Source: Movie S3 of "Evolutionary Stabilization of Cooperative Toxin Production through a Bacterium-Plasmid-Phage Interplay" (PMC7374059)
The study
The authors use fluorescent reporters, modelling and genome analysis to study the toxin colicin Ib (gene cib) and temperate phages in Salmonella enterica serovar Typhimurium SL1344.

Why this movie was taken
To follow two reporters in the same living bacteria. GFP is driven by the cib promoter. TagRFP-T (red) reports the lysis genes of prophage ST64B, which are replaced by T7 polymerase that drives RFP from a plasmid. Microcolonies in a CellASIC ONIX chamber got LB for 3 h, LB with the iron chelator DTPA (100 µM) for 20 min, DTPA plus the DNA-damaging drug mitomycin C (0.5 µg/ml) for 20 min, then DTPA alone. Spinning disk, 100x objective, one image per 10 min; printed clock 00:00 to 08:00, read as h:min. Whether clock zero is the start of the LB phase is not stated. The caption lists merged, GFP and RFP versions; the frames seen show one green panel, so whether this is the merged or GFP version is unsure. No scale bar.

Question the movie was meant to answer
Which cells show each reporter signal, when, and how do signal and cells change over time?

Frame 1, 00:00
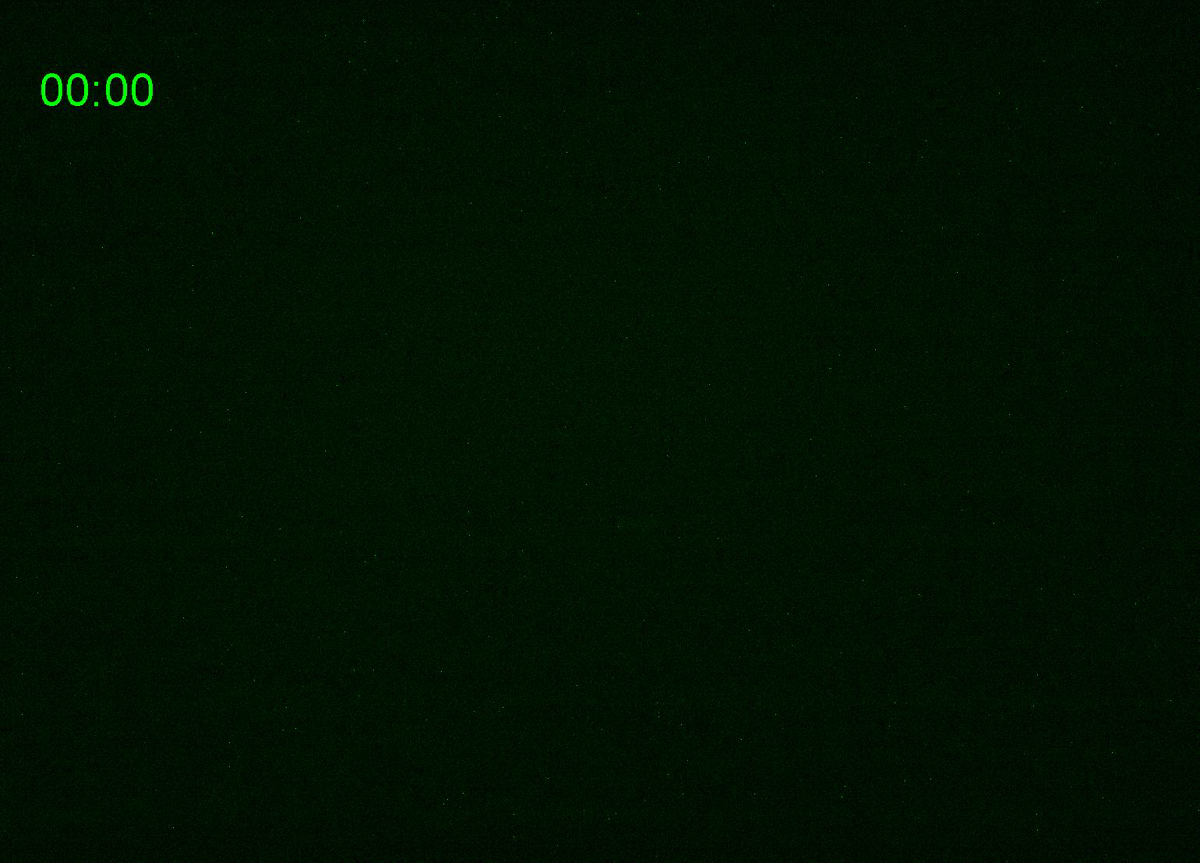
Each *Salmonella* cell here carries a toxin gene and a dormant virus, and at clock zero the cib promoter is essentially silent. From other work, cib is held off by two repressors (PMC4675545, PMC3879352): LexA, which is cleaved when RecA senses damaged DNA (the SOS response), and Fur, which represses while iron is plentiful. DTPA should therefore relieve Fur and mitomycin C should remove LexA, so the two together should open cib strongly. DNA damage also induces prophages such as ST64B. Colicin Ib has no lysis gene of its own, so its release may depend on phage lysis, which makes it important whether the same cell switches on both programmes. Here T7 polymerase replaces the ST64B lysis genes, so TagRFP-T reports that decision without ST64B's own lysis proteins, although other SL1344 prophages could still burst the cell.

At present only one faint, short, rod-like patch rises barely above background after strong brightening; it is probably a single cell or a pair with trace GFP. This fits repressed cib in iron-sufficient LB: sister movies of the same protocol print LB from 00:00 to 02:50, so clock zero is probably the start of the LB phase. Non-expressing cells would be invisible, so the frame cannot give the cell number. Only the GFP signal is present in this version, so TagRFP-T cannot be judged.

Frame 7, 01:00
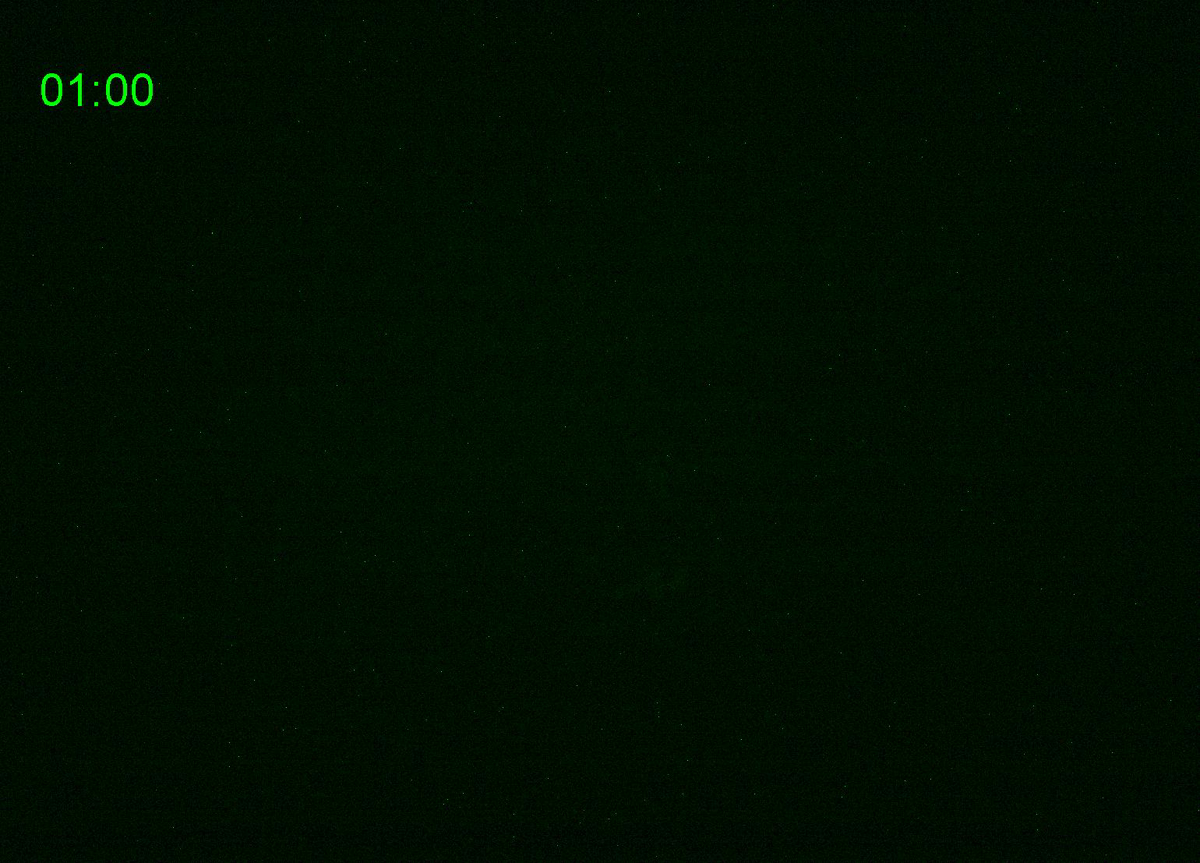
The bacteria are growing and dividing while cib stays nearly shut. The first faint rod became clearer by 00:10-00:20, then lengthened and kinked into angled segments by 00:50. By 01:00 it is a small cluster of short rods, the start of a microcolony. The kinking is probably daughter cells sliding alongside each other after division as they push end to end, though exact divisions cannot be counted in this noise. A second faint patch nearby, hinted at from 00:30, is now a small group too. It was more likely present but undetected than newly arrived.

Signal per cell shows no sustained rise. The early gain could be focus, and the background dims over the hour, probably by bleaching. The simplest reading is leaky GFP shared among growing daughters, with Fur and LexA still repressing cib. Healthy growth without induction fits the LB phase. No lysis is recognisable, though the loss of dark cells would be missed.

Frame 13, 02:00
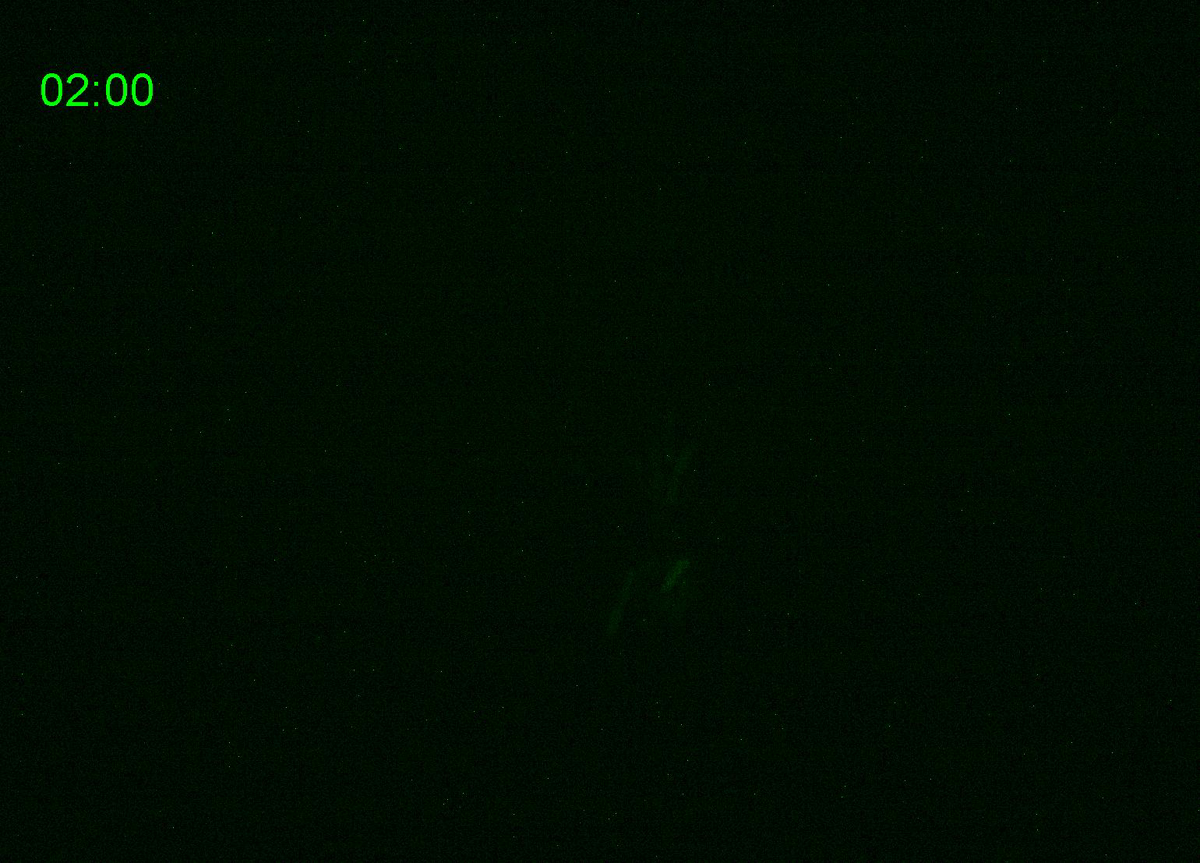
The two microcolonies keep growing, and by 02:00 one cell in the lower group holds clearly more GFP than its neighbours, probably the first single-cell opening of cib. From 01:00 to 01:50 both groups spread slowly and stay faint. Then, within one 10-min step, several rods stand out. A short rod within the lower group roughly doubles its GFP over background, whereas an elongated rod at that group's edge and at least one in the upper group gain only about half as much again. The background does not brighten, but sharper focus could explain part of the smaller gains.

DTPA is an unlikely cause: sister movies of the same protocol are still labelled LB at this clock time. Spontaneous SOS in one cell is more likely, since other work finds a small fraction of *Salmonella* expressing cib without inducers (PMC4675545), though sisters sharing leaky GFP unequally would look similar. One time point cannot decide. The signal remains very weak, far from full induction, and no lysis is recognisable.

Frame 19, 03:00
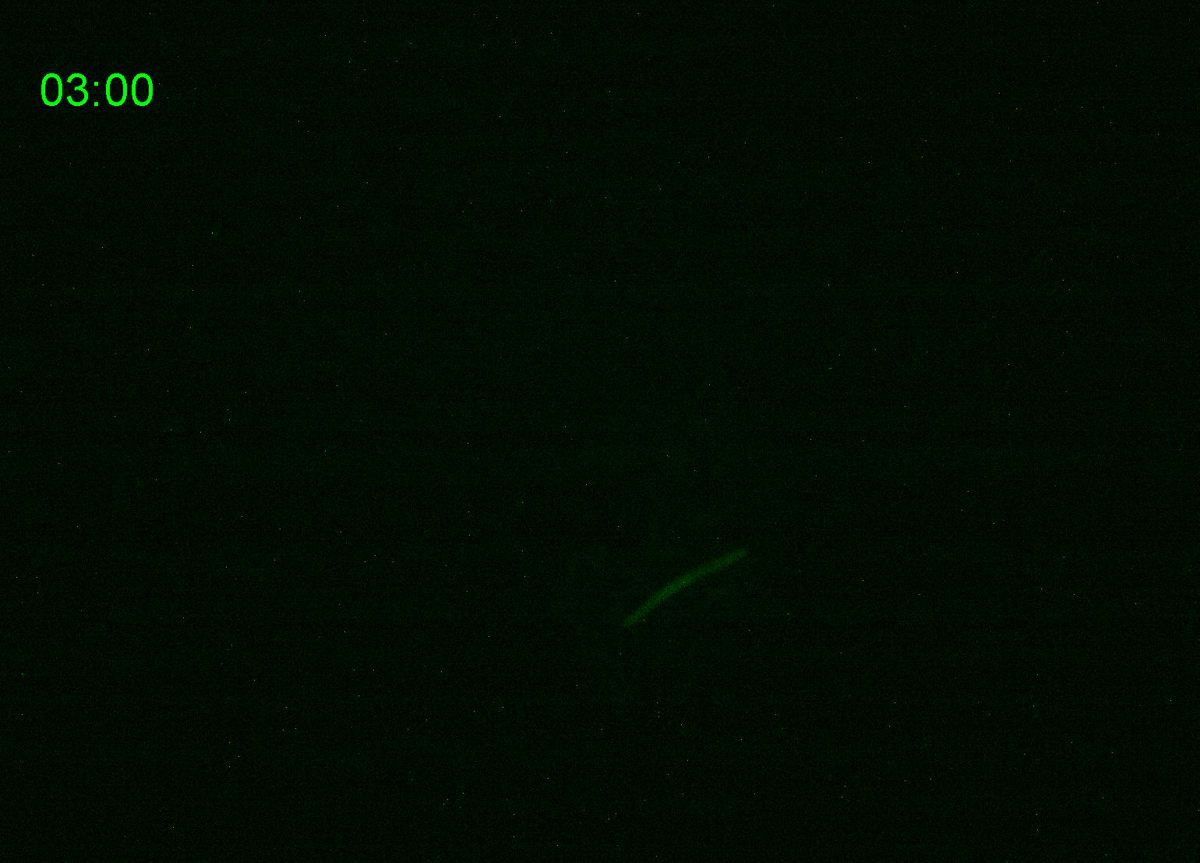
A single cell in the lower microcolony has switched on cib and grows without a visible division, while its neighbours go on diluting their trace GFP. It is the short rod that stood out there at 02:00. From 02:10 it lengthens steadily, roughly threefold by 03:00, into one gently curved filament with no visible gap. Its brightness rises as it grows, so its total GFP must be climbing through new synthesis. The edge rod and the upper group fade instead, so their brightening at 02:00 was not sustained induction. An inducer reaching the whole chamber should act on every cell, so this one-cell response argues for a cause inside the cell.

Filamentation together with cib expression points to spontaneous SOS. In related enterics, RecA-driven LexA cleavage also releases SulA, which blocks FtsZ ring assembly while growth continues. That probably happened here, although undetected septa in a chain of cells remain possible. The cell's steady growth and sharp outline show it has not lysed.

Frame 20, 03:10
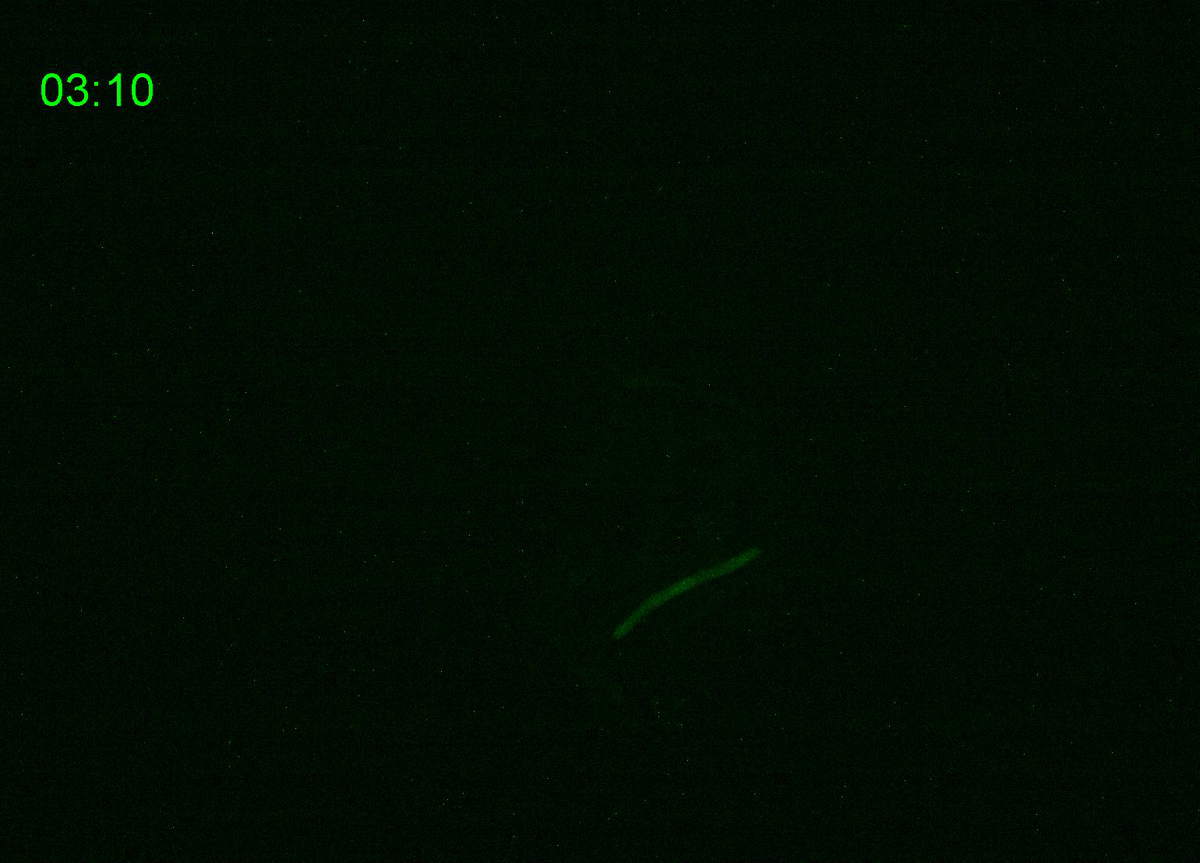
The filamenting cell is still growing without a visible division and keeps cib switched on. In ten minutes it lengthens by roughly a sixth and gains a slight second bend, probably from pushing against packed neighbours. Its GFP is at least as bright as before despite the added volume, so synthesis must be outpacing dilution. The unbroken outline fits a continuing SOS division block and shows no lysis or leakage.

The neighbours remain barely detectable. A faint arc of cells in the upper group and traces beside the filament are visible, but one frame this dim cannot show that they are inducing. By the printed schedule of sister movies DTPA arrives at 03:00, so it has probably just reached these cells. Relief of Fur should then raise GFP across both groups, after a delay for iron depletion and GFP maturation, so its absence now does not argue against that timing.

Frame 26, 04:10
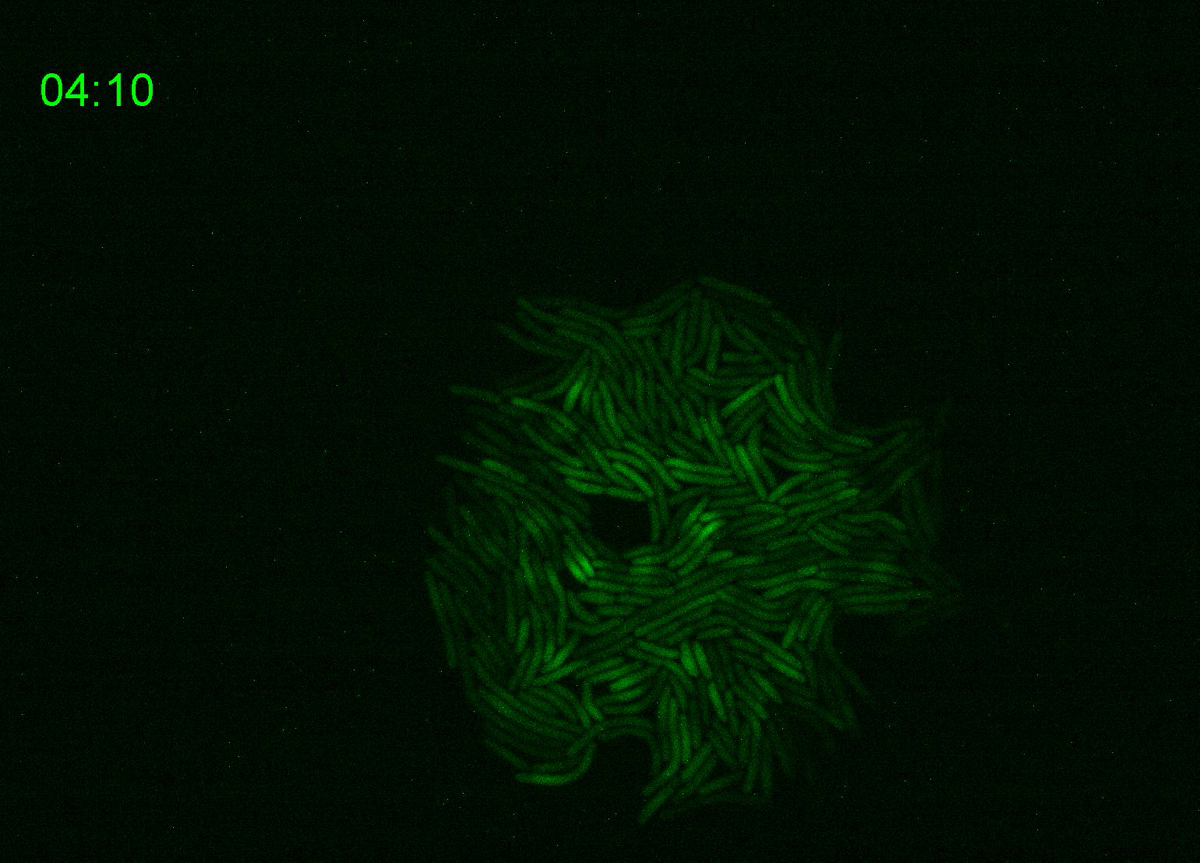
Nearly every *Salmonella* cell has now switched on cib, turning a largely invisible population into one merged microcolony of several hundred rods. A few cells lead at 03:20-03:30, the rest become visible by 03:40-03:50, and GFP per cell is still climbing at 04:10 although the colony is spreading, so synthesis outpaces dilution.

This near-synchrony points to an external trigger rather than spontaneous SOS. Sister movies of the same protocol show DTPA at 03:00, mitomycin C from 03:20 to 03:40, and the same GFP onset whether or not prophages are present. Fur relief therefore probably started the rise and LexA cleavage may be boosting it, but this signal cannot separate them. Sisters still differ severalfold, with a few bright cells beside a dark gap, probably a chamber post.

The early filament lengthens until 03:40, then loses about a quarter of its GFP concentration by 04:00 while its neighbours rise to match it, so it can no longer be told apart. Growth outrunning a weakened cib response would explain the loss; defocus or leakage is possible. Most cells remain unlysed rods without widespread filamentation.

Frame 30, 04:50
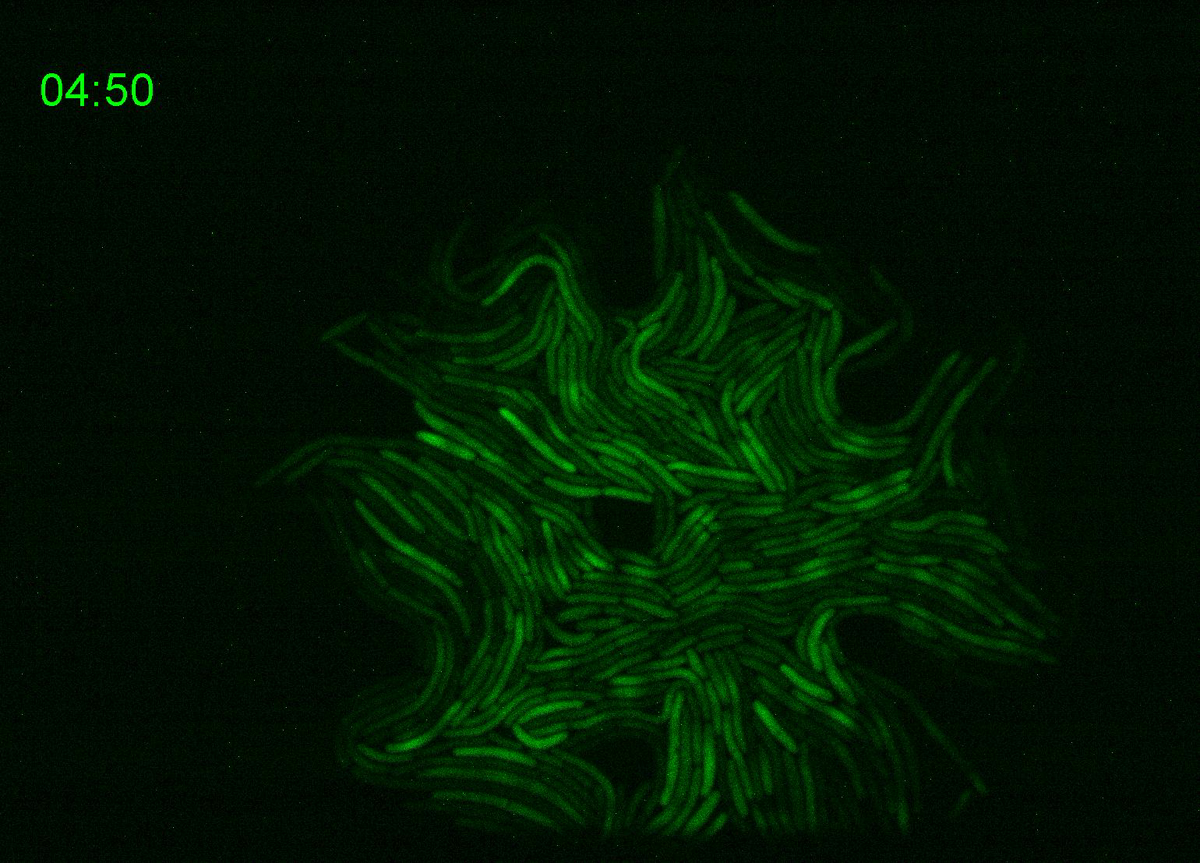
The *Salmonella* cells now keep growing but largely stop dividing, and a second rise in cib expression begins. Between 04:10 and 04:50 most rods lengthen into filaments, about twofold or more. The growing cells push the colony outward into arms and buckle into hooks and S-bends. This is the widespread filamentation missing at 04:10, and it fits mitomycin C damage activating RecA, with SulA probably blocking FtsZ.

GFP per cell dips or stalls until about 04:30, as growth dilutes it, then climbs by 04:50. The strongest gains are in scattered filaments, while the bright sisters beside the gap fade towards the average. Such unequal gains argue against a simple exposure change. LexA cleavage is probably adding to Fur relief, with damage or repair varying between cells.

The gap keeps its size and place while cells bend around it, and it sits with the colony's other dark notches on the same regular grid as the chamber posts seen in sister movies, so it is a post. No lysis is evident, and dim edge filaments may be out of focus.

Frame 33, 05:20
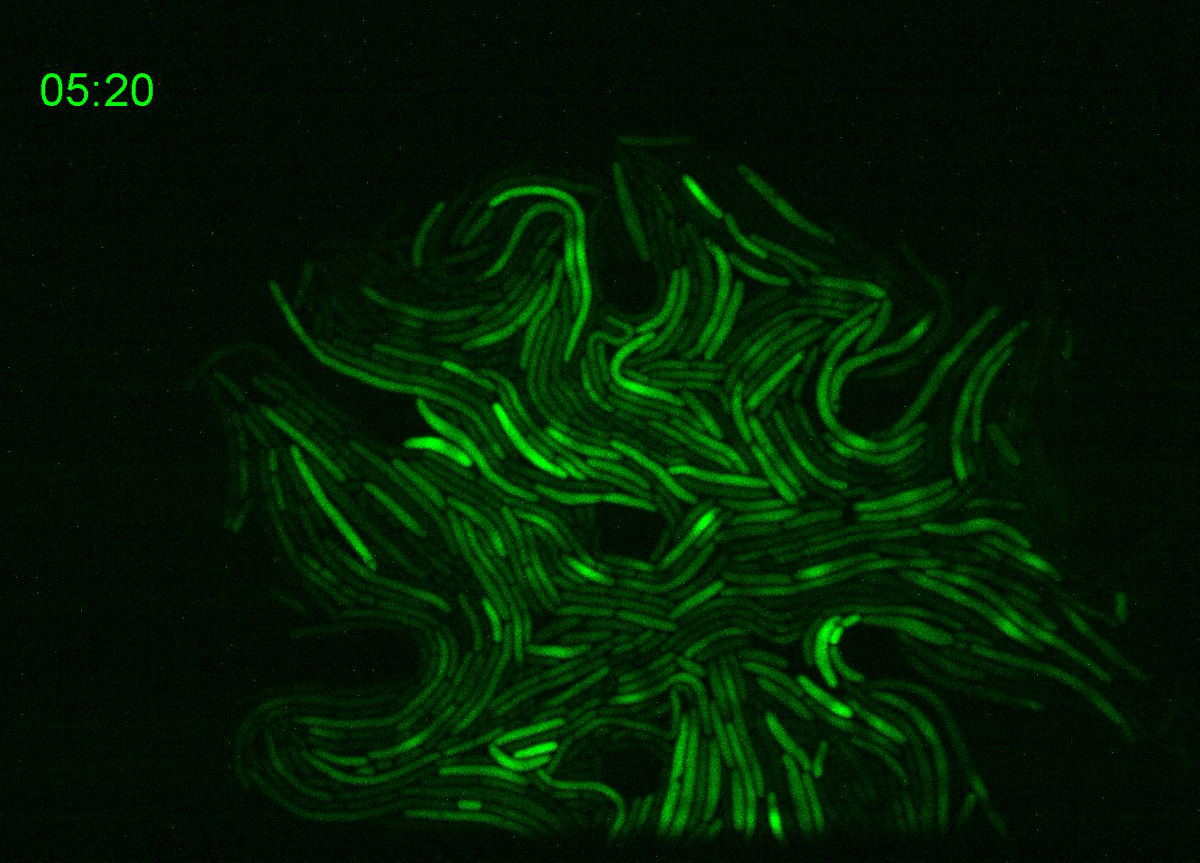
The *Salmonella* cells are now putting more of their output into cib than into growth. GFP rises in most cells at each step from 04:50 to 05:20, most steeply in a scattered minority that pull well ahead of their neighbours. The S-bent filament above the central gap and the pair at the nearby left-flank notch are already leaders at 04:50; they brighten nearly twofold but lengthen only slightly, so GFP is concentrating as dilution slows. The colony's arms still creep outward and the hooks enlarge, so growth continues.

By the schedule printed in sister movies, mitomycin C left at 03:40. Unrepaired DNA crosslinks could then be keeping RecA active and LexA low, while DTPA keeps Fur relieved. The spread between cells probably reflects different damage or repair, though copy number of the reporter plasmid could contribute.

Short rods at the rim suggest that the division block is incomplete. No bright cell visibly bursts or empties; darker patches may hold dim or out-of-focus cells.

